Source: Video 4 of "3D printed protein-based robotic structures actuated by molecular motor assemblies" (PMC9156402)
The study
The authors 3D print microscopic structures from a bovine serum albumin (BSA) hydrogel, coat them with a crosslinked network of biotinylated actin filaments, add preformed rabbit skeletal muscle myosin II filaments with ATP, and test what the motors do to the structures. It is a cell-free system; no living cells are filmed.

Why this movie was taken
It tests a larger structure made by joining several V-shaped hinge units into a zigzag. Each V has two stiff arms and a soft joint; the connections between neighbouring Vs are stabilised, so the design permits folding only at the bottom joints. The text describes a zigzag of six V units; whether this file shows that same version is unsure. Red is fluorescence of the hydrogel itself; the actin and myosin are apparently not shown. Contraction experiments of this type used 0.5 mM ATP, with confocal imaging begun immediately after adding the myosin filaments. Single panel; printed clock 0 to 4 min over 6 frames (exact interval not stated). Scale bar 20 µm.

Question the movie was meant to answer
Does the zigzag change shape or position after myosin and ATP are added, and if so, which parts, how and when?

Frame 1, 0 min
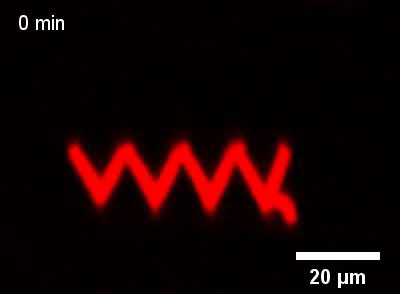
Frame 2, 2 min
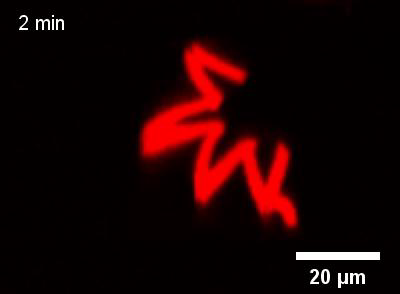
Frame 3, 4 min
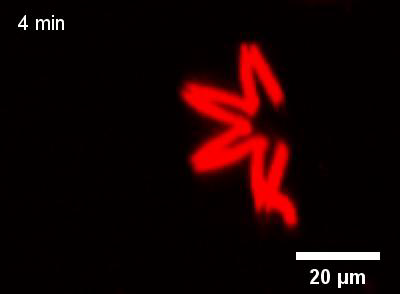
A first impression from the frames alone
The stabilised top connections open and stay wider, supplying part of the curl. Seen: all three connections end near 65-70°. They start at about 50-58°, depending on whether vertices or arm edges are used, so each gains roughly 10-20°. Geometry gives an independent check: rotation of the free arm relative to the anchored outer arm must equal the summed closing of the Vs plus the summed opening of the tops. The free arm turns about 178° by 4 min, while the earlier angle readings give about 150° of V closing, leaving about 30° for the tops. In the first interval the shortfall is about 40°, mostly at the first connection. Inference: the stabilised joints are compliant hinges working in the opposite sense to the soft ones. Coat tension spanning their outer side, or load from the arms, could pry them open. The curl is therefore tighter than bottom joints alone would give, so the design does not strictly confine movement to the bottom joints. Each angle carries about 5-8° of error.

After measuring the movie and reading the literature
Zigzag's upper corners widen unevenly during curling
In one motor-driven printed zigzag, two of three upper corners end about 11 to 17 degrees wider after it curls up, but the images cannot tell whether the corners themselves open or the soft arms beside them bend.

Two limits come first. The images cannot show whether the upper corners open or the arms beside them bend, and no actin image or motor-free zigzag was available. Cause is untested.

The movie shows one four-V printed protein zigzag, anchored at its right end, curling after myosin and ATP. The clock runs 0-10 min, and the curled shape is nearly steady from 4 min.

The first reader claimed that all three upper corners open and supply part of the curl. Capsule fits to each arm gave 60/53/56 degrees at the start and 71/62/73 at 4 min, while the Vs closed by 149 in total and the free arm turned 179. Edges facing each corner gave 56/55/52 changing to 67/54/69, holding to 10 min; synthetic chains were recovered within about 3 degrees. So 2 of 3 corners widen, by about 10-17 degrees. The middle one gains 0 or 9 depending on method. The summed gain of 27-36 degrees matches the reader, but the angle sum follows from the same arm directions and proves nothing extra. The large first-corner value at 2 min comes from a smeared frame.

At 4 and 6 min the near-corner angle at the two widened tops is unchanged while the outer arm halves open 18-22 degrees, which looks like bending. But in straight-arm synthetics a true opening of 9-17 moved the near reading by only 3-6, and by 10 min the first corner resembles a hinge. I leave this undecided. Bending is documented for single Vs.

The paper says connections were stabilised so that only bottom joints fold, and its six-V design has crossbars. The version filmed is drawn and appears without them, so it does not test that brace.

The views are 3D renderings. A 20% vertical stretch would erase the summed opening, and compression would enlarge it. Of 24 usable arm-length estimates, 16 fall below 1 and one exceeds 1.2, so the sign is likely right but the size is insecure.

Other movies split, 1 of 2. The braced robotic-arm corner opens from about 62 to about 99 degrees with a hand attached; the caged-ATP arm goes from 73 to 71-75, though it was pre-incubated with motors.

The paper prints these frames without top angles. What is left as new is a few angles from one structure: soft links yielding where a drawing treats them as rigid.

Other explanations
1. Corner acts as a compliant hinge (the reader), about 0.28 overall. For: at 10 min T1 near +5 and far +9 resemble a straight-armed hinge in the synthetic (+4, +12); braced robotic-arm top opens. Against: T3 near stays flat (-1) where a hinge would read +6 to +8; T2 hardly moves. Coat on the outer side: untested, actin not shown.

2. Arms bend, about 0.32. For: at 4-6 min outer halves open 18-22 with near unchanged at T1 and T3; documented bending mode. Against: T1 loses this split by 10 min; the near reading is nearly blind to true opening.

3. Projection or axial-scale artefact, about 0.2. Views are 3D confocal renderings. A vertical stretch of 1.2 cancels the summed opening; compression of 0.85 raises it to about 50 and makes all three tops end at 62-65. Scale implied by arm lengths: 16 of 24 estimates below 1 (arms 3, 4, 6, 7); arm 5 gave 1.02-1.12; arm 2 1.03-1.29, one of them above 1.2; arm 1 unusable. This leans against stretch but assumes no out-of-plane tilt, which was not measurable.

4. Blur or saturation bias in whole-arm edges, about 0.05: synthetics show small similar bias open and closed.

5. The 2 min T1 peak alone: motion during the stack, about 0.6.

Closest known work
PMC9156402 (source; opened): nearest. Same structure; arm bending reported for single Vs (Extended Data Fig. 8). Left as new: only the angle values at the tops of one four-V zigzag, 2 of 3 widening.

PMC11727244 (opened, passages): hydrogel microhinge modelled with thick bars assumed rigid; different actuation, corner opening not examined in the passages read.

PMC10352372 (opened, passages): light-driven multi-joint microactuators, total bending rises with joint number; unintended joints not discussed in the passages read.

PMC13398139 (search abstract only): modelling of compliant origami coupling crease and panel deformation; same general principle.

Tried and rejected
- Angle sum as independent proof: an identity of the same directions.
- Near/far split as proof of arm bending (my first reading): withdrawn, because the straight-arm synthetic shows the near reading responds only 3-6 degrees to 9-17 of true opening.
- Vertical stretch as full explanation of the sum: needs about 1.2; 1 of 24 usable arm-length estimates (arms 2-7) exceeds that. Not excluded if the chain tilts.
- Whole-arm edge bias: small in synthetics.
- T1 jump at 2 min as real overshoot: smeared frame.
- 'All three tops open': not met for T2 in edge fits.
- Fig. 4b as a test of braced tops: eyeballed only.

